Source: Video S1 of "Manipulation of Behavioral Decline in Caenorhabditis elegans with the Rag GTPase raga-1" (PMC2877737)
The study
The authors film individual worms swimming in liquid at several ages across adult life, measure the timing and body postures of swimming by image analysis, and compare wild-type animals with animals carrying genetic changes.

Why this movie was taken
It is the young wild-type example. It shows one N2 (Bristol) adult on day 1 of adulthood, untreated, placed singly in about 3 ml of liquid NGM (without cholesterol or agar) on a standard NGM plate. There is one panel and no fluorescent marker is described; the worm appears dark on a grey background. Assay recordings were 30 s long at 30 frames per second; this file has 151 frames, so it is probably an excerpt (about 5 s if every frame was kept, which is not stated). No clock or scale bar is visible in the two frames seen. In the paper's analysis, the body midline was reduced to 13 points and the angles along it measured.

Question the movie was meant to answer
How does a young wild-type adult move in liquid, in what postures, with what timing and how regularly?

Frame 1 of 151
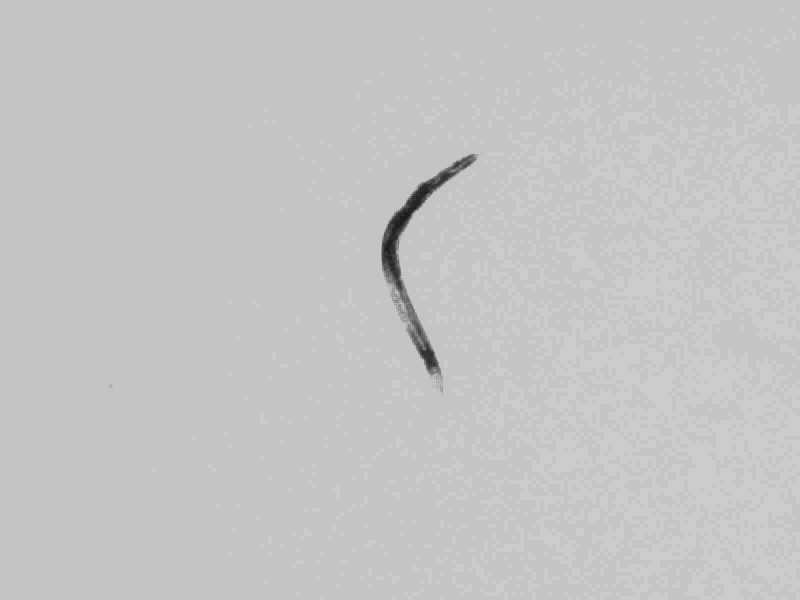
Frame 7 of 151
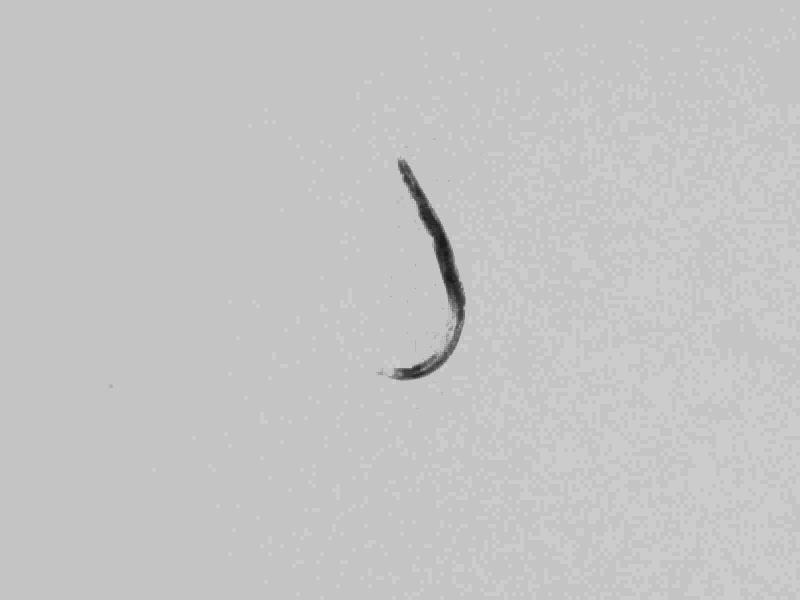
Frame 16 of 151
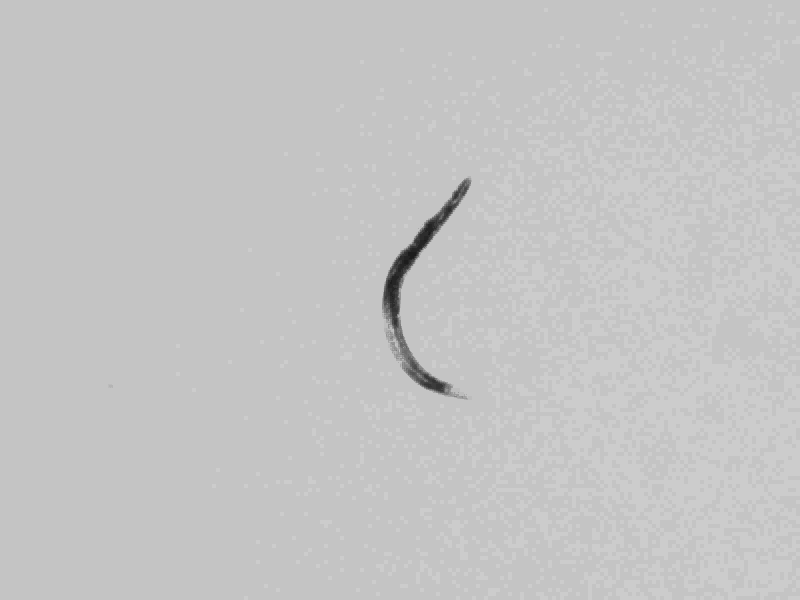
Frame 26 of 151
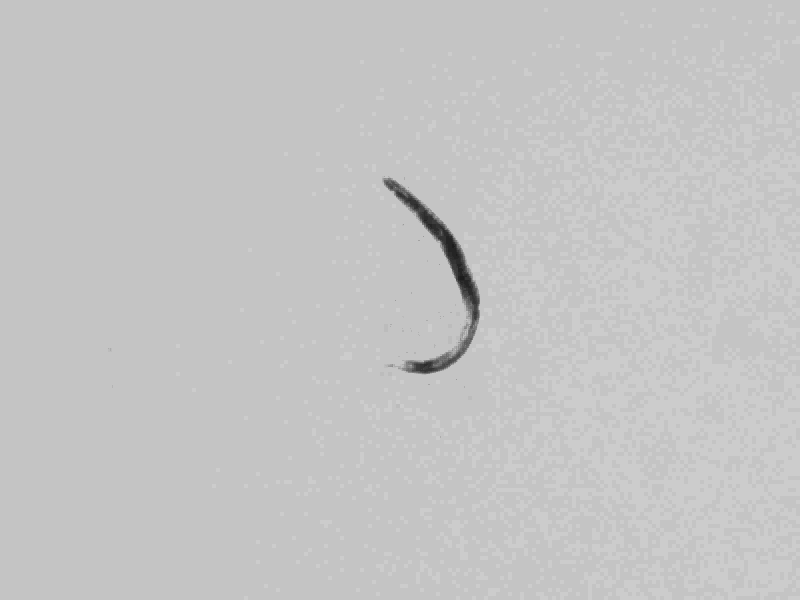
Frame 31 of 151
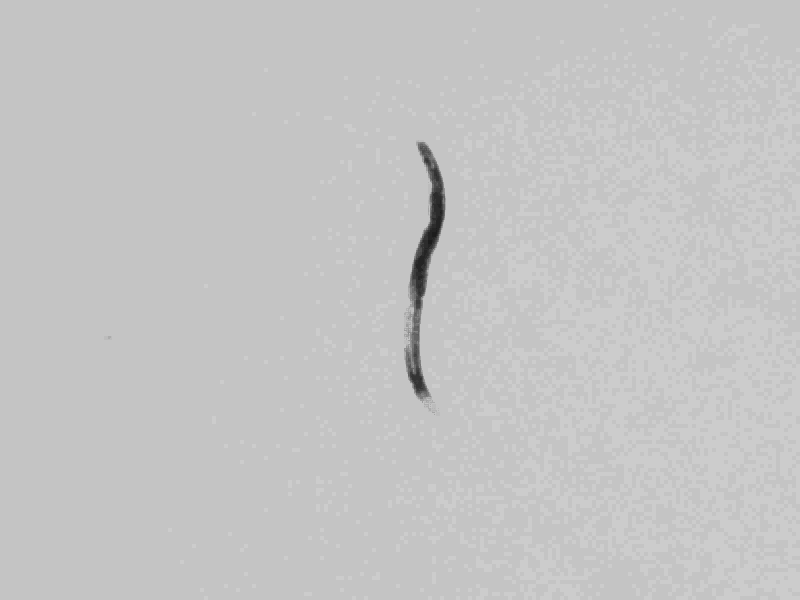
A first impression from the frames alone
Bends start at, and the worm travels toward, the end that looks more like a tail. Seen: in every cycle the fine-tipped half changes side before the blunt half (5, 22, 39, 76, 108, 125). The worm also moves toward that tip against a speck, including when the speck is still (same phase at 122 and 142). The clear part is narrow and whip-like and bends as a thin filament (121, 128, 138, 146). The opposite end is blunt and in places shows paler contents between two darker rows before the darkest trunk begins (71, 103, 116). Known: a hermaphrodite tail is a clear thin spike, whereas the head is blunter and holds a pharynx ahead of the dark gut. Inference: the notes favour a transparent head, but three readings remain: a forward swimmer with a transparent head, an unusually long bout of tail-first swimming, or a clip saved in reverse time order. Reversed order would flip wave direction and travel together and give ordinary head-first swimming. The note that the clear end leads in the study's other clips makes a rare backward bout less likely, but favours neither a transparent head nor a shared export effect. The choice matters because it decides whether B-type or A-type motor neurons drive these waves, and it flips any claim about timing asymmetry.

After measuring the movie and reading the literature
Probably ordinary head-first swimming, head partly erased
In this clip the bends start at the clear, thin-looking end and the worm moves that way; that end is most likely a see-through head partly lost from the video, which would make this ordinary forward swimming, although the head cannot be recognised in this clip itself.

What could not be tested comes first: no pharynx or pumping can be resolved in Video S1, and I found no test of time direction inside the file. Which end is the head is therefore inferred.

A swimming C. elegans normally starts each bend at its head. The first reader saw bends starting at an end that looks like a tail. The motion is real. Midlines in 151 of 151 frames show all of about nine cycles starting at the clear end, with a 5-frame delay along the body and a 17.3-frame period. Against a background speck, the worm moves toward that end in 128 of 130 overlapping one-cycle windows, by about a tenth of its length per cycle.

The thin look is also real in the file. Measured from the front of the dark body, the pale tip is 9 pixels or wider in only 7 of 151 frames. An earlier measure that made it look broader was confounded by the shortening visible tip, and I withdrew it. The tip is 7% of body length, which would suit a tail. Yet it is barely darker than background, on a coarse grey scale, so faint parts could be missing.

The best evidence comes from another clip. In S3, an older wild-type worm, the leading end holds an internal dark spot ahead of a paler gap in 127 of 136 frames, and the trailing end in none. That is plausibly the pharynx. Removing faint pixels there narrows the end from about 14 to 6 pixels. This shows that the mechanism can work, not that it happened in S1.

Waves start at a pale-tipped end in 5 of 5 other clips opened. The leading tip is clearly longer in S2, S4 and S6, tied in S3 and shorter in S7. Travel agrees in S3 and S4, is inconclusive in S6 and untestable in S2 and S7.

A reversed clip is unlikely: the leading end bends more in 6 of 6 clips, as the anterior does in the published matrices, and reversal would not change which end bends most. True tail-first swimming is not excluded by that, because bends can grow at the tail in reverse swimming. It is opposed by the Methods, which call backward cycles very rare, and by Fig 1B, which assigns a thin pale tip to the anterior.

Conclusion: about 88% ordinary forward swimming, already described in the source paper; about 8% tail-first; about 4% reversed. The remaining lesson concerns video quality.

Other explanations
A. True tail-first swimming in S1, about 8%. For: narrow tip in most frames, tip length that fits a tail, blunt trailing end. Larger bending at the leading end does not exclude it, because CeleST reports that reverse swimming can show amplification at the tail. Against: backward cycles very rare by the Methods; about nine regular cycles in a clip chosen as the young wild-type example; Fig 1B.
B. S1 saved in reverse time order, about 4%. For: slow swimming looks similar reversed; I had no test of time direction inside the file. Against: reversal swaps wave direction but not which end bends most. The leading end bends more in 6 of 6 clips (SD at the two ends: S1 3.05/2.04, S2 6.07/1.01, S3 2.83/1.54, S4 3.41/2.55, S6 3.55/2.71, S7 6.52/3.46), and the published matrices show strong bending near A. A reversal shared by all clips is also opposed by S3, where the likely head leads (127 of 136 frames).
C. Wave direction from a tracking error, below 1%: all cycles, r = 0.97, and independent agreement from travel in 128 of 130 windows.

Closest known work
PMC2877737 (opened; source, nearest): reports head-to-tail waves in these swimmers. Same behaviour. All that is left is the note that the head in this file can look like a tail, which is about video quality, not biology.
PMC4102393, CeleST (passages read): sets head and tail by swimming direction, swapping if reverse swimming exceeds 50% of the time; tail-started waves rare; amplification possible in reverse swimming. Same head/tail problem, other recordings.
PMC8903547 (passages read): finds the head as rounder and less dark than the tail. In S1 the two rules disagree if my reading is right.
PMC4277086 (passages read): describes long, fast swimming bends and head-to-tail propagation in crawling; no head/tail ambiguity in what I read.
PMC5780044 (title and opening only): separate oscillators for backward movement; relevant only under rival A.

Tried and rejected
Width from the visible tip: withdrawn as proof of a broad head, because tip shortening mixes dark body into the measure; the front-anchored test came out against a consistently broad tip. Longer pale tip as a head marker: clear in S1, S2, S4, S6, tied in S3, reversed in S7, so not decisive. Averaged straightened images: no pharynx resolved in S1. Raw image travel (S1 net -51.5 px toward the clear end) and summed links (S1 only +22.9 px; S3 -24 and S7 +15 px toward the leading end): unreliable because the plate is shifted. Still-window travel: 83% positive for S1, 94% for S3, 85% for S4, 40% for S6; replaced for S1 by single-speck tracking (128 of 130). Larger bending at the leading end: kept only against time reversal. Direct time-direction test: none found.

